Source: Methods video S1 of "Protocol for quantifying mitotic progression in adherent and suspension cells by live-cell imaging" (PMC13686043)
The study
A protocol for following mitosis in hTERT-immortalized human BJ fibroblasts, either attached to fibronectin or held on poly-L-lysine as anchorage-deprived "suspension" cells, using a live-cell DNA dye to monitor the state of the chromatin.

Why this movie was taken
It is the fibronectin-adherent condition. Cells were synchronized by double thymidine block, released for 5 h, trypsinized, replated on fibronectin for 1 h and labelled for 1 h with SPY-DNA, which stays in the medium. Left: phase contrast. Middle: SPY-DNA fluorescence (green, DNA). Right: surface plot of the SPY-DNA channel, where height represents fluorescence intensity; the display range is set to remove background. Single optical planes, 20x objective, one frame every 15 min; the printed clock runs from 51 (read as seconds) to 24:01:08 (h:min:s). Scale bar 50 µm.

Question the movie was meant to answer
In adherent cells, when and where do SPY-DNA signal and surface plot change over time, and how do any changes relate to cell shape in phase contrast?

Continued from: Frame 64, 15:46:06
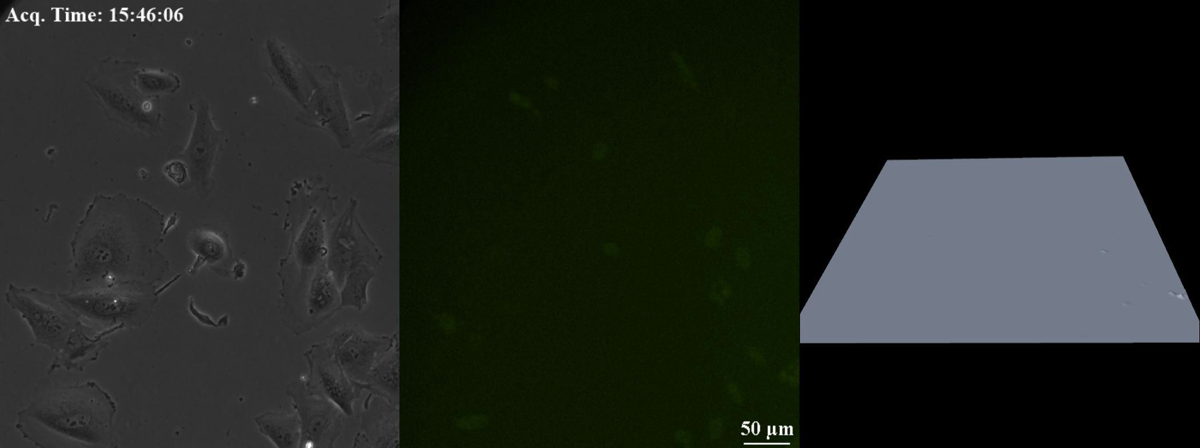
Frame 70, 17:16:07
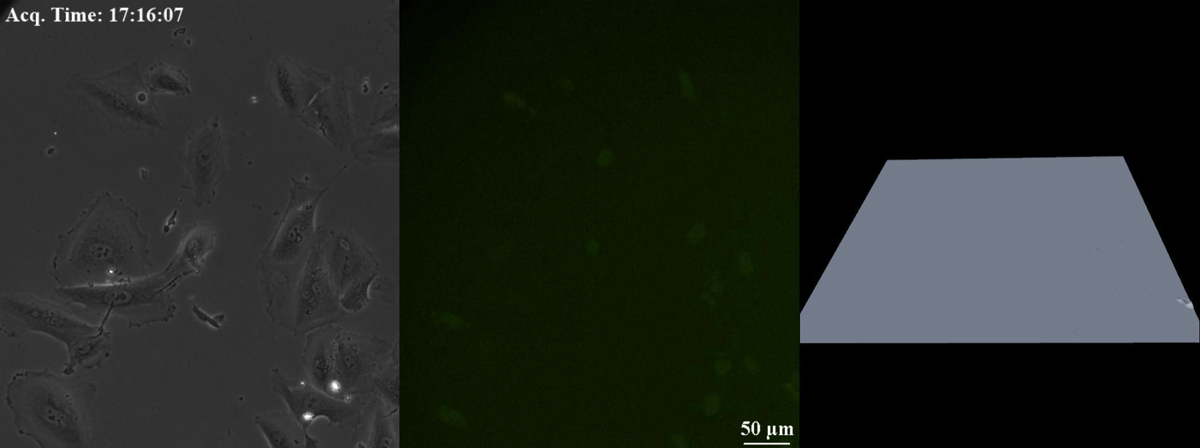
The fibroblasts are still in interphase, and the central cell now resolves its rounding by re-adhering rather than dividing. It fans out a ruffled edge at 16:01–16:16, draws up into a dome by 16:46, then flattens and reaches its lower-left neighbour by 17:16. Its nucleus gives a compact but sub-threshold SPY-DNA signal and raises no peak. This weakens the early-detachment alternative: myosin II contraction probably outpaced adhesion, until Rac-driven protrusion gained hold on fibronectin again. The neighbour spreads a lamella toward it from about 16:46.

In the right cluster, the upper cell pulls away from the one below and narrows into a spindle, leaving a thin tail at 16:46, then sends out a long process; its lower partner, whose chromatin is still in several clumps, spreads.

A brilliant refractile body on the lower-right cells appears by 16:31 without a matching DNA peak, so debris or a dying fragment is likelier than mitosis. The isolated low spikes elsewhere fade, as fluctuation near threshold would; only the far-right signal persists, over the lobed nucleus there.

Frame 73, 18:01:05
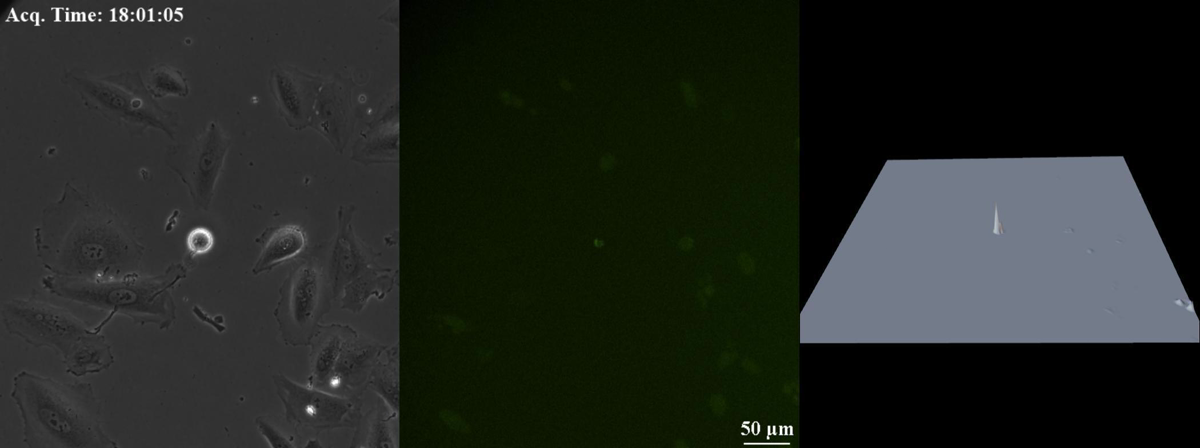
The central fibroblast has probably entered mitosis, so its earlier contractions ended in rounding rather than in the lasting re-adhesion I described. At 17:31 it is still anchored with a ruffled margin and no SPY-DNA peak. By 17:46 it is a refractile ball with a distinct peak, and by 18:01 a smooth, brighter sphere above a thin stalk, its peak narrower. Chromatin compaction and rounding again appear within one frame, and the new peak separates this event from the earlier peakless rounding. A dying cell with condensed DNA is possible, but the smooth, unblebbed sphere favours CDK1-driven entry. Coming hours after the main wave, it is probably a cell that lagged the synchronization, since a second division would require an unusually short fibroblast cycle.

In the right cluster, the upper cell retracts its long process, leaves its neighbour and draws into a teardrop with a refractile margin. A tiny plot ripple roughly matches its nucleus, so early mitotic entry is possible, but myosin-driven retraction could explain the shape.

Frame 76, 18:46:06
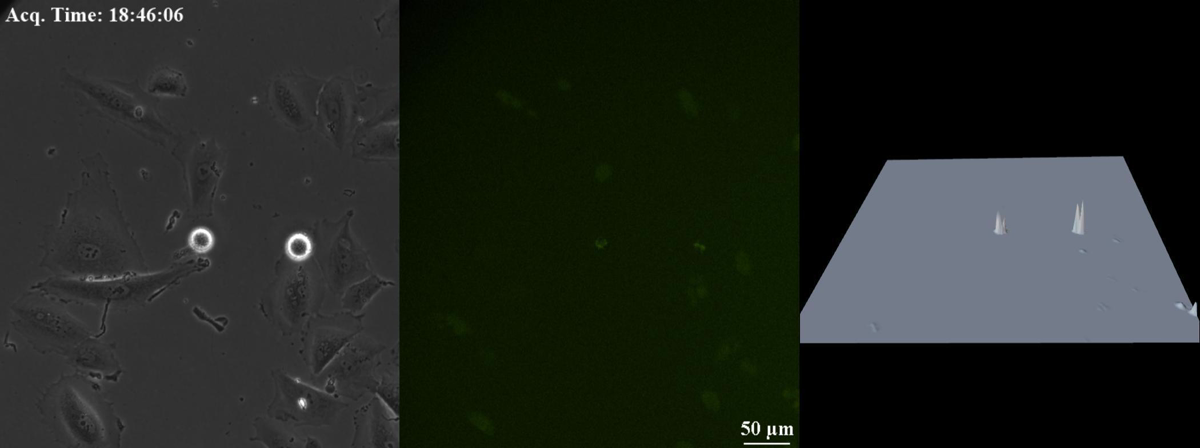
The second late mitotic entry is now clear: the right-cluster teardrop I left undecided was on its way into mitosis. At 18:01 it still has a tapered tail and what looks like a nucleus. By 18:16 it is a refractile ball with a beaded rim and a tall SPY-DNA peak, and by 18:31 a smaller, smoother sphere. In that first step its DNA area falls by about two fifths and its peak rises 2.5-fold with almost no change in summed signal, so CDK1-driven packing and RhoA/myosin II tension probably coincide here too. The touching cell, which went through the first wave, stays flat with its chromatin in several clumps.

The central cell has stayed round for about an hour without blebbing, which favours mitosis over death. At 18:46 both spheres show divided peaks, yet neither cleaves: the right cell's chromatin is a short, waisted bar, perhaps a plate seen edge-on, and the central one's is a broad V, so chromosomes may be congressing or tilting through the focal plane.

The central sphere's ragged tether changes side, so it is not a fixed retracting tail, and its left neighbour extends a narrow process toward it. The bottom-left cell narrows as a tiny ripple appears near its nucleus, but it remains flat and attached.

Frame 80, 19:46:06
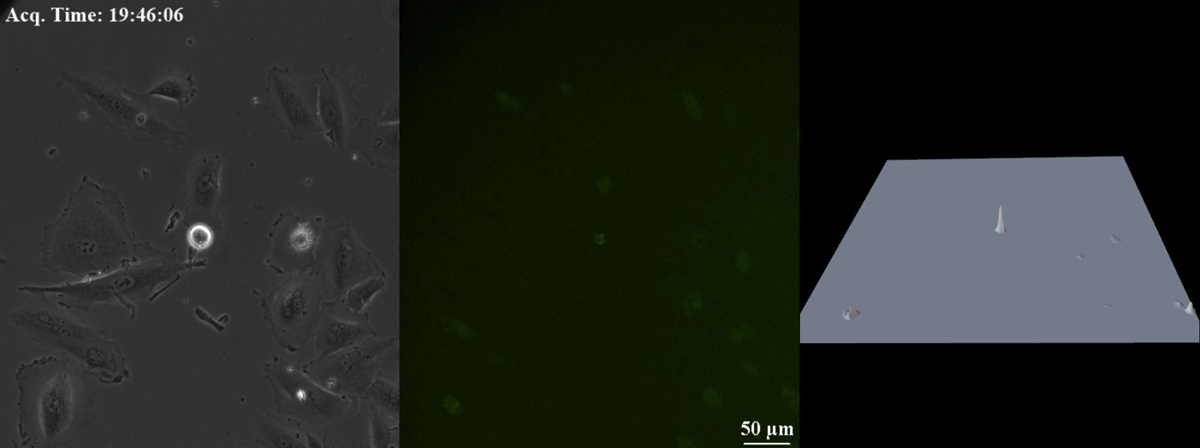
The right-cluster fibroblast has left mitosis, about 75–90 minutes after rounding, and its chromatin does not visibly separate. It stays a smooth sphere with divided SPY-DNA spikes through 19:16, lengthens into an oval with a slight waist by 19:31, and by 19:46 has flattened into a ragged disc around a rough, refractile dome, its peak gone. While the cell elongates, its DNA remains one small wedge near the waist, and at 19:46 it is a faint, broken ring inside a single body. The cortex therefore seems to attempt anaphase shape change and early furrowing around unsegregated chromosomes, then relaxes and respreads as CDK1 activity falls. The related dye SiR-DNA, under imaging light, causes chromatin bridges that obstruct segregation and cytokinesis (PMC10509460), so the label is a possible cause; slippage is another.

The central sphere does not follow, after about two hours rounded: its peak narrows and rises by 19:46, so chromatin stays compact. This may be a spindle-checkpoint delay. Its thin tether persists where the left neighbour's process reaches it.

The bottom-left cell spreads a broad, ruffled margin by 19:16 while its middle thickens, and a low, jagged SPY-DNA patch rises at 19:31 and persists. Its nucleoli stay distinct, so a contracting, thicker nucleus explains the patch better than condensation.

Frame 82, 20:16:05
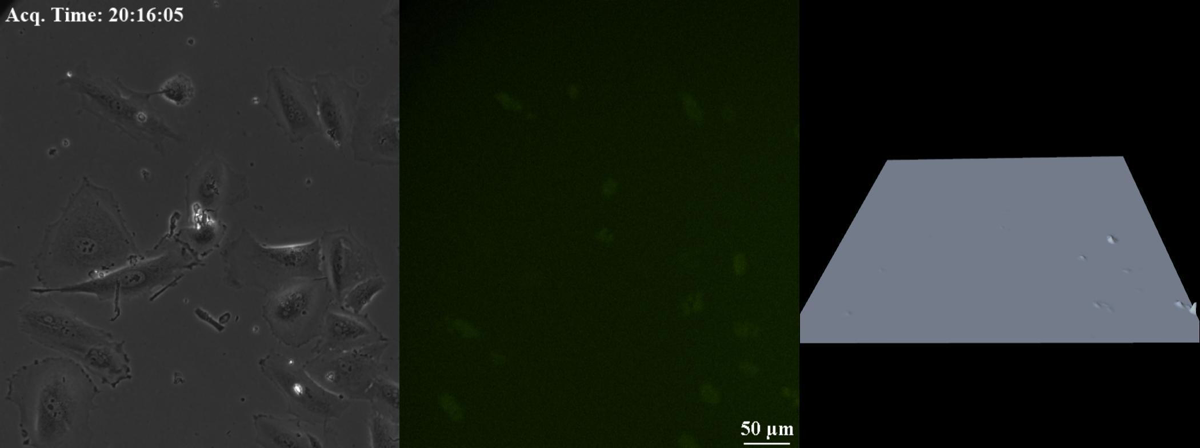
The central fibroblast has now left mitosis too, about 2 h 15 min after rounding. It is a smooth sphere at 19:46 and a cluster of blebs by 20:01, while a lower, divided SPY-DNA peak persists. By 20:16 it is a flat, ragged-edged body, its peak is gone and its chromatin is one faint, notched patch. Cortical relaxation is again visible before chromatin falls below threshold, probably as CDK1 activity collapses and integrin adhesions re-form. I see one spread body with refractile lobes against its upper neighbour; all the detectable chromatin lies in that body, so the lobes are more likely lingering blebs or shed fragments than a second daughter.

The right-cluster cell flattens further and throws a broad lamella leftward beneath a taut, concave upper edge, suggesting Rac-driven protrusion balanced by myosin tension. It still looks like one cell, with chromatin too faint and scattered to outline a normal nucleus, which favours failed segregation.

The bottom-left cell flattens with clear nucleoli as its patch fades, as expected if its nucleus was only temporarily thicker. The small tethered top cell rounds up without a peak, its nucleus unchanged, favouring contraction over mitosis.

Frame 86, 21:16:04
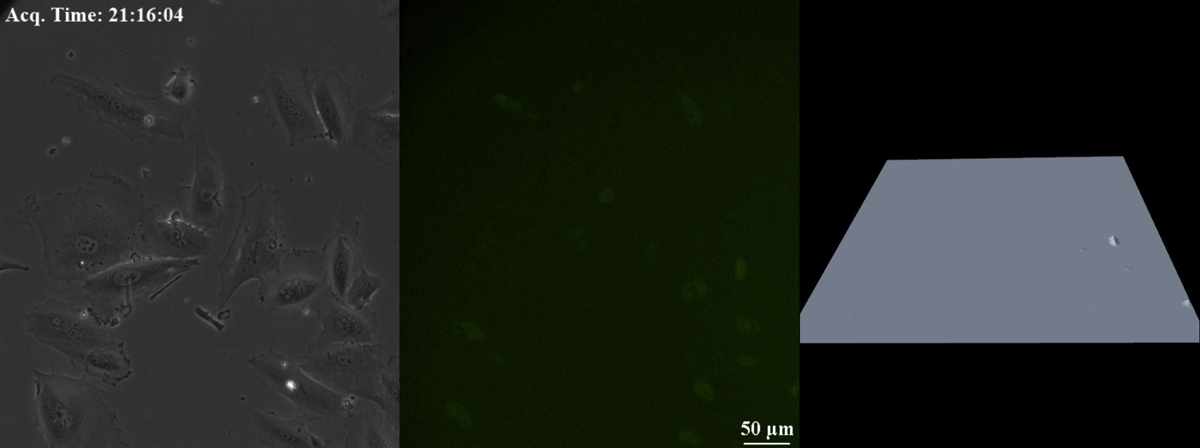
The fibroblasts are back in interphase, and both late-mitotic cells finish respreading without a SPY-DNA peak. The central cell loses its refractile lobes by 20:46 and lies as one flat body with a beaded upper edge. From 20:31 its faint chromatin sits in two unequal clumps inside that body, so it appears to have left mitosis as one cell with a divided or lobed nucleus. The right-cluster cell swings out of its group, anchored under a taut, bright edge as its lamella reaches the central cell by 20:46. By 21:16 that edge has flattened, the cell is a broad, pointed polygon, and a gap has opened between them. Rac-driven spreading, then contact inhibition of locomotion, could explain this. It too looks like a single cell, its chromatin too faint to outline.

The cell it left, a first-wave cell with clumped chromatin, narrows from disc to oval, and the left spindle withdraws its tail between 21:01 and 21:16, probably by myosin II contraction.

The persistent small spike roughly matches the oval nucleus of a narrow, attached right-cluster cell, so a compact or dye-bright interphase nucleus can cross threshold without mitosis. The small top cell stays compact but peakless.

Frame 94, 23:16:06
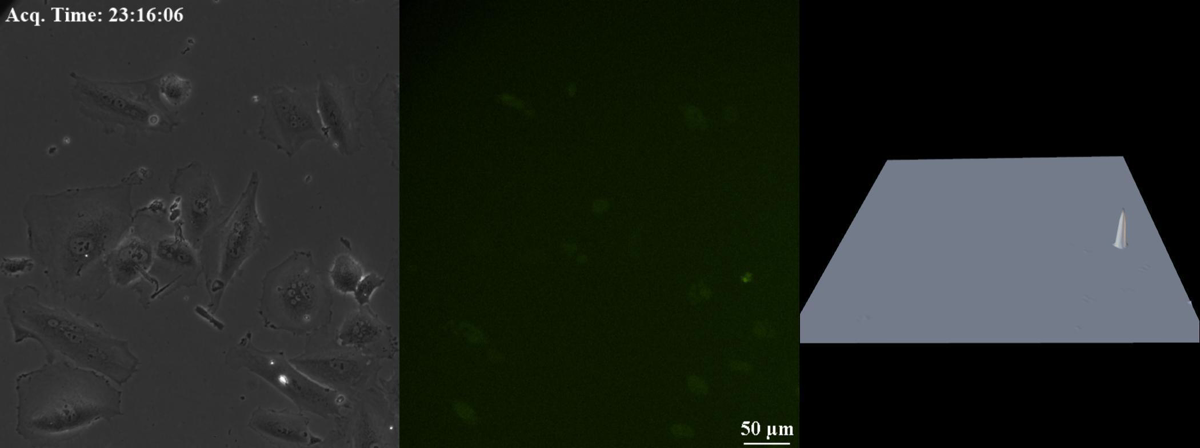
A third late fibroblast has probably entered mitosis, in the right cluster. It stays a narrow, attached spindle through 22:31, shortens into an oval with a ragged margin by 23:01, and by 23:16 is drawn in against its neighbour, still dim and ragged-edged. SPY-DNA has already collapsed into a compact spot: within 15 minutes its area falls by a third and its peak rises 2.6-fold while the summed signal stays almost the same. Chromatin compaction is thus complete before rounding is, as expected if condensin-driven packing outpaces the slower build-up of cortical tension; one frame cannot exclude pyknosis. This was the cell whose persistent spike I called interphase: over two hours is long for prophase, and its summed signal was already about 1.7–2 times that of the other late cells before their mitoses, so a dye-rich or unusually large genome in G2 is likelier.

Other shape changes occur without a peak. The oval cell beside it spreads a ruffled lamella all round, its chromatin still in several clumps from the first wave. The former mitotic right-cluster cell narrows into a spindle, widens by 23:01 and narrows again. The left spindle shortens into a compact, nucleolated body. Probably Rac-driven protrusion and myosin II contraction alone drive these interphase changes.

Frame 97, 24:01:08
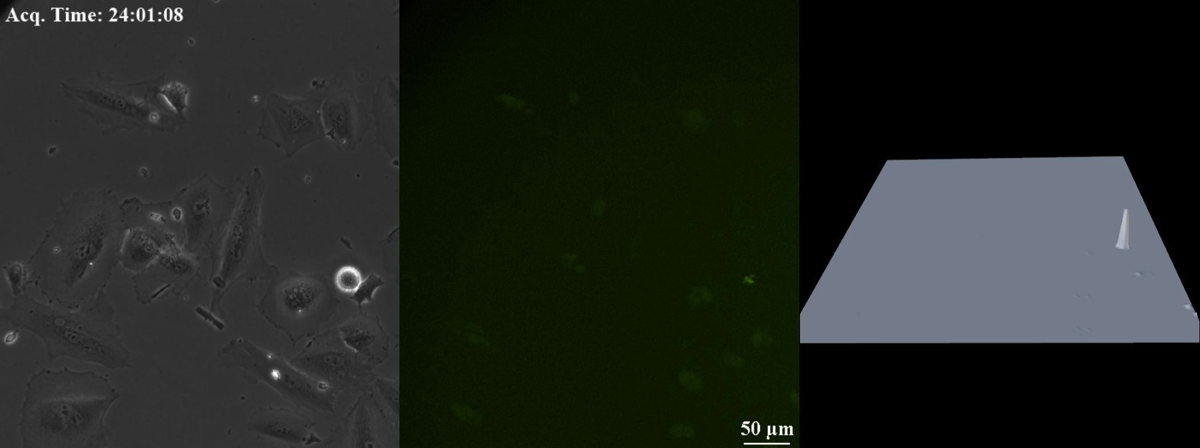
The right-cluster fibroblast completes mitotic rounding and ends the movie undivided. Its ragged, dim body becomes refractile by 23:31 and a smooth, bright sphere by 23:46–24:01, while its SPY-DNA peak stays tall and narrows at the base. An unblebbed sphere rounding gradually favours mitosis over the pyknosis I left open. Its chromatin was already fully compact at 23:16 and hardly changes as the cell rounds, so here CDK1-driven condensation led and RhoA/myosin II tension followed over 15–30 minutes; at about 45 minutes, staying round need not mean delay.

The flat neighbour narrows by 23:31 and respreads, its chromatin still a ring of clumps more than 13 h after its own mitosis, so its nucleus has not recovered an oval form. The central cell likewise keeps two unequal clumps. The central spindle widens and then narrows. The small top cell stays compact under a bright edge. None raises a distinct peak, and the new right-side ripples match no rounding cell. In this movie, then, a sustained peak together with rounding marks mitosis better than either alone, with one main wave followed by a few late entries, and nuclear shape afterwards shows that exit was often not a clean division.

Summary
Human fibroblasts spread on fibronectin by actin-driven protrusion, then polarize and migrate. In mitosis, CDK1 probably coordinates chromosome compaction with adhesion remodelling and myosin-based rounding; its inactivation would allow decondensation and respreading. The movie shows these shape and DNA changes, not the molecules.

From 51 s to about 5:30, discs become spindles and interphase nuclei slowly take up faint SPY-DNA. The first cell rounds with a peak at 5:46. Entries then cluster, and by 7:31 several spheres coexist, as expected of partial synchrony. Cells stay round for about 1–2.5 h, then bleb or flatten and respread; the topmost takes about 3.5 h. By 10:31 the main wave is nearly over. Cells then migrate in interphase until late entries at 17:46 (exit by 20:16), 18:16 (exit by 19:46) and 23:16, the last still undivided at 24:01. The upper-left and left-edge cells visibly yield two bodies, with unevenly shared chromatin; the topmost, right-cluster and both late exiting cells respread as single bodies with lobed, clumped or scattered chromatin.

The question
Largely answered. SPY-DNA compacts and distinct peaks rise at rounding cells, within one 15-minute frame or slightly before rounding finishes (5:46, 6:16, 6:46, 7:01, 8:16–8:31, 17:46, 18:16, 23:16). At clear entries, DNA area falls by about 30–50% and peak brightness rises two- to threefold while summed signal changes by only about 3–25%, so peaks report packing more than dye gain. Peaks last while cells stay round, sometimes splitting or changing height, then fall as cells bleb and flatten (8:01–8:31, 9:31–10:31, 19:46–20:16). Flat cells mostly stay below threshold, but dye-bright, lobed or contracted interphase nuclei raise low peaks (13:31, 19:31, 21:16), and rounding occurs without a peak (15:46). Sustained peak plus rounding is therefore the best mitotic sign. Peak loss marks exit, not successful division. Chromosome stages and exact order remain unresolved, because DNA is small, single-plane and sampled every 15 minutes.

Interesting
1. Several cells leave mitosis without clean segregation. The topmost turns from a 3.5 h sphere into a horseshoe and then one disc with a ring-like, later long nucleus; the right-cluster cell keeps clumped chromatin to the end; the 18:16 cell elongates at 19:31 around one DNA mass. Slippage produces such deformed nuclei in RPE-1 and BJ cells, cytokinesis failure does not (PMC13672370). The related dye SiR-DNA causes light-dependent anaphase bridges (PMC10509460) and DNA damage (PMC5962532); thymidine stress is another candidate. Confidence is high for abnormal nuclei, low for the cause. Test with unlabelled and unsynchronized cells, H2B and membrane markers, and a dye and light titration.

2. Blebbing precedes SPY-DNA peak loss in the right-cluster cell (10:01 versus 10:31) and the central cell (20:01 versus 20:16). The cortex may relax before chromatin decondenses, through differently timed dephosphorylation, though blebs could also accompany cleavage. Confidence is moderate for the order, low for the cause. Test with one-minute z-stacks, cyclin B1 and RhoA reporters, and partial phosphatase inhibition.

3. The central cell contracts without a peak at 15:46, re-adheres by 17:16, then rounds with one at 17:46. In HeLa and U2OS cells, adhesion complexes shrink in G2, hours before mitosis (PMC6122981), so weakened adhesion may have preceded condensation, or this may be ordinary migration. Confidence in a link is low. Test with FUCCI, paxillin imaging and a CDK1 inhibitor across many cells.

